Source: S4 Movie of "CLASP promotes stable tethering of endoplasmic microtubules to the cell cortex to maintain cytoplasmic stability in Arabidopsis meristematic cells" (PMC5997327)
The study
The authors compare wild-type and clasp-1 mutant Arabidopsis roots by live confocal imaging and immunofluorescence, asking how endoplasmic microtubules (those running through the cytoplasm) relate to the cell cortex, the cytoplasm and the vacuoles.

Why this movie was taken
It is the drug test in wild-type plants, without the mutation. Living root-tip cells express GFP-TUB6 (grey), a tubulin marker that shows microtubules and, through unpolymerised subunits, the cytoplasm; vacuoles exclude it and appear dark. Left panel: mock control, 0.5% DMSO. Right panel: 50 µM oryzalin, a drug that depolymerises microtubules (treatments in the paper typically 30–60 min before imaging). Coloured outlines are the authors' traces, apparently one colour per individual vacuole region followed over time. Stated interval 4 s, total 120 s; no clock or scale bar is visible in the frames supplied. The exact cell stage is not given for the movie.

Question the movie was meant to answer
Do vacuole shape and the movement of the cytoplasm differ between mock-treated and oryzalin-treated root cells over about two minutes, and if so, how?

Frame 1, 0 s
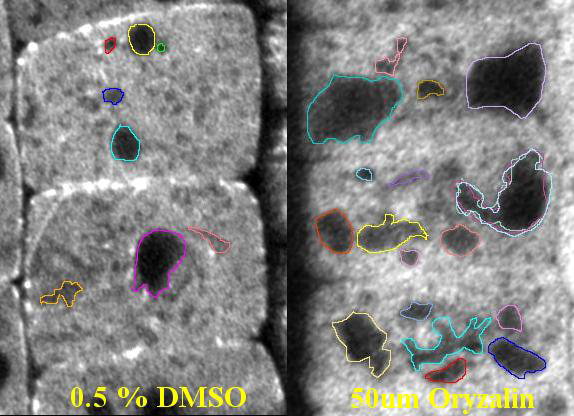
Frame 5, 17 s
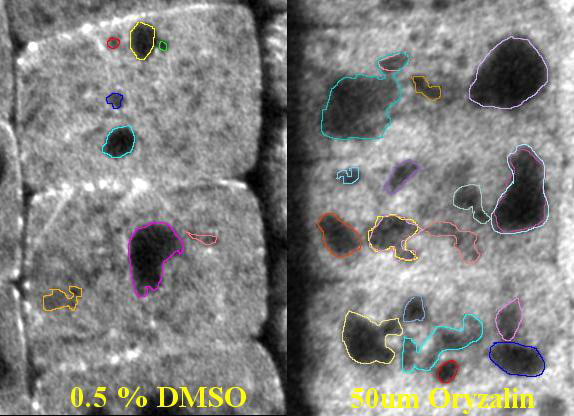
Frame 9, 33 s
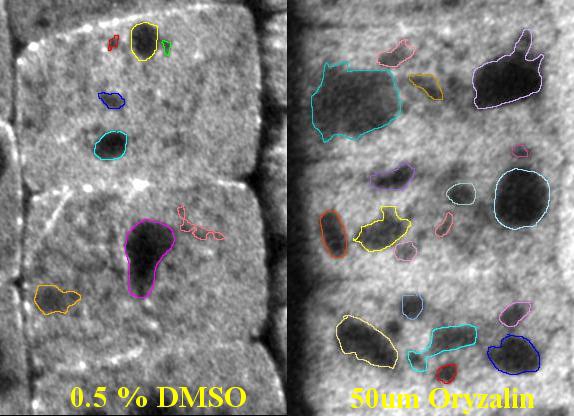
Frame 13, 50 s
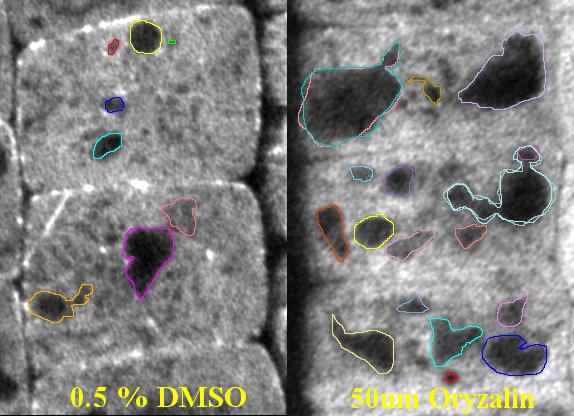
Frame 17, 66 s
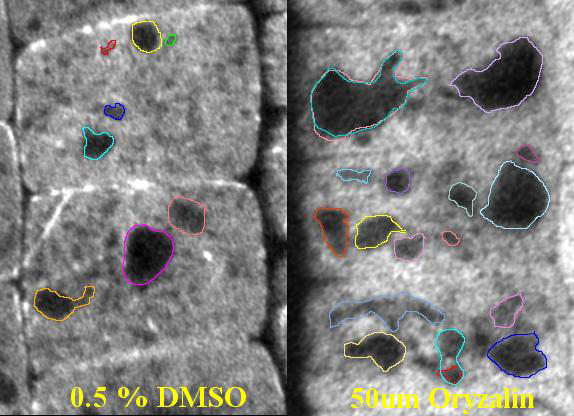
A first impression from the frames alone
A small vacuole disappears for good as the largest vacuole gains a lasting arm: the best fusion candidate in the movie. Seen: a small separate profile lies between the two big vacuoles in frames 1-16. From frame 17 it is no longer traced or evident there, and the largest vacuole now has a side arm or forked edge reaching to about the near edge of the lost profile. That side stays extended or forked through frame 30, with changing detail. Most other joinings here reverse within one to a few frames; this one does not reverse in about 54 s. Inference: real fusion or drainage into the larger vacuole is more plausible here than for the flickering bridges. The small profile leaving the section while an unrelated lobe slides in remains possible. The earlier notes did not follow this profile.

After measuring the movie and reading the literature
Fate of a vanished small vacuole is undecided
In one drug-treated root cell a small dark compartment leaves its place while the largest vacuole beside it grows a forked edge, but this single-plane movie cannot show whether the two merged, and most of what is seen fits the ordinary shifting of vacuoles the paper already reports.

The tests that would decide fusion, a luminal dye with photobleaching and fast z-stacks, cannot be run on this single-plane movie. One further test came out against my own first reading, so I have narrowed it.

When microtubules are removed, vacuoles in young root cells become rounder and more mobile. The first reader chose one small vacuole profile, in one cell, and proposed that it merged for good with the largest vacuole at frame 17.

What is seen: the profile is real, and visible without outlines in the paper's Fig 5C. Its outline ends after frame 16, and its site does empty, brightening from 0.17 to 0.77 of cytoplasm brightness by frame 19. The neighbouring edge of the largest vacuole becomes darker and forked.

What became of it is undecided. An untraced dark spot lies just to the right in 13 of 14 later frames, and is darker than the spot found there in 12 of 16 earlier frames. It could be the old neighbour, the profile, or both. However, the area around this spot loses darkness overall, while the arm side gains about 122 units and the middle and right lose about 84. That speaks against a simple slide to the right, and leaves uptake by the largest vacuole possible.

Three things weaken uptake. Half of the gain is the lower prong, a separate spot that was arriving before the loss and looks separate again in frames 25 and 29. At frame 17 there is no dark path from the largest vacuole to the site of the profile's bulb or tail (barriers 0.70 and 0.68), although the arm approaches the tail site in frames 20 and 26-28. And persistence proves little: in the clasp-1 movie both joinings I followed were later traced apart. All 8 traced profiles in the DMSO half remain at frame 30, but these are two small groups of cells, so no drug effect on fusion follows.

The nearest other paper I opened shows that meristem vacuoles can form connected networks, so separate profiles may already share a lumen. The source paper reports and plots the general behaviour, mobile and variable vacuole sections after oryzalin, without following this profile.

My view is ordinary reshaping and movement through the plane, about 60%; uptake by the largest vacuole, about 20%; joining the right-hand vacuole, about 15%. Cause and lumen continuity are untested. Interest is low.

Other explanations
1. Fusion or drainage, whole or of the left tail, into the largest vacuole: about 0.2. For: darkness shifts left; the traced upper prong at frame 17 reaches about x = 425, where the tail was. Against: at frame 17 the barrier to the tail site is still 0.68; half the gain is the pre-existing lower spot; no step in section area (8682, 9047, 8664, 8745 px in frames 16-19, a weak test). A fusion between 4 s frames could be missed.
2. Joining the teardrop vacuole on the right: about 0.15. For: barrier on that side 0.48 at frame 17 and right-hand box 210 at frame 17 against 138±33 before. Against: that box then falls to 142 and 139; the barrier was already 0.48-0.50 in frames 7-8, at the neighbour spot.
3. Annotation or display effect alone: about 0.05. Against: the site empties in masked pixels.
Drift or spliced frames: rejected.

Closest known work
PMC5997327 (opened): same cells; reports mobile, variable vacuole sections, does not follow this profile.
PMC11635288 (opened, passages): nearest other paper opened. Vacuoles in meristematic Arabidopsis root cells form connected tubular networks, tested by photobleaching a luminal dye. Same: profiles separate in one plane may share a lumen. Differs: no oryzalin passage seen, no such event followed.
Not opened, from search openings only: PMC10659295, PMC12716901 (guard-cell vacuole fusion); PMC9445043 (Wortmannin-induced fusion in root cells).
Left as new: only the course of one profile in one cell, with undecided cause.

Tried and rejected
My first reading, that the profile slid right and survived, was tested with a darkness budget and not upheld: the right-hand box lost darkness. My earlier barrier test after frame 16 was aimed at the spot, which may be another body; it was repeated at fixed sites. The S3 check of that test is weak: barriers are 0.38-0.56 before joining and 0.23-0.41 in frames 5-14, so they overlap, they stay low after separation, and some search points fell outside the objects. An automatic contour profile failed on these small regions. Outline darkening: one spot reads 0.42 untraced and 0.43 traced, but the profile itself is traced in every frame to 16, so this is not excluded for it. Total gap darkness is noisy (274-514), so the budget is suggestive only.

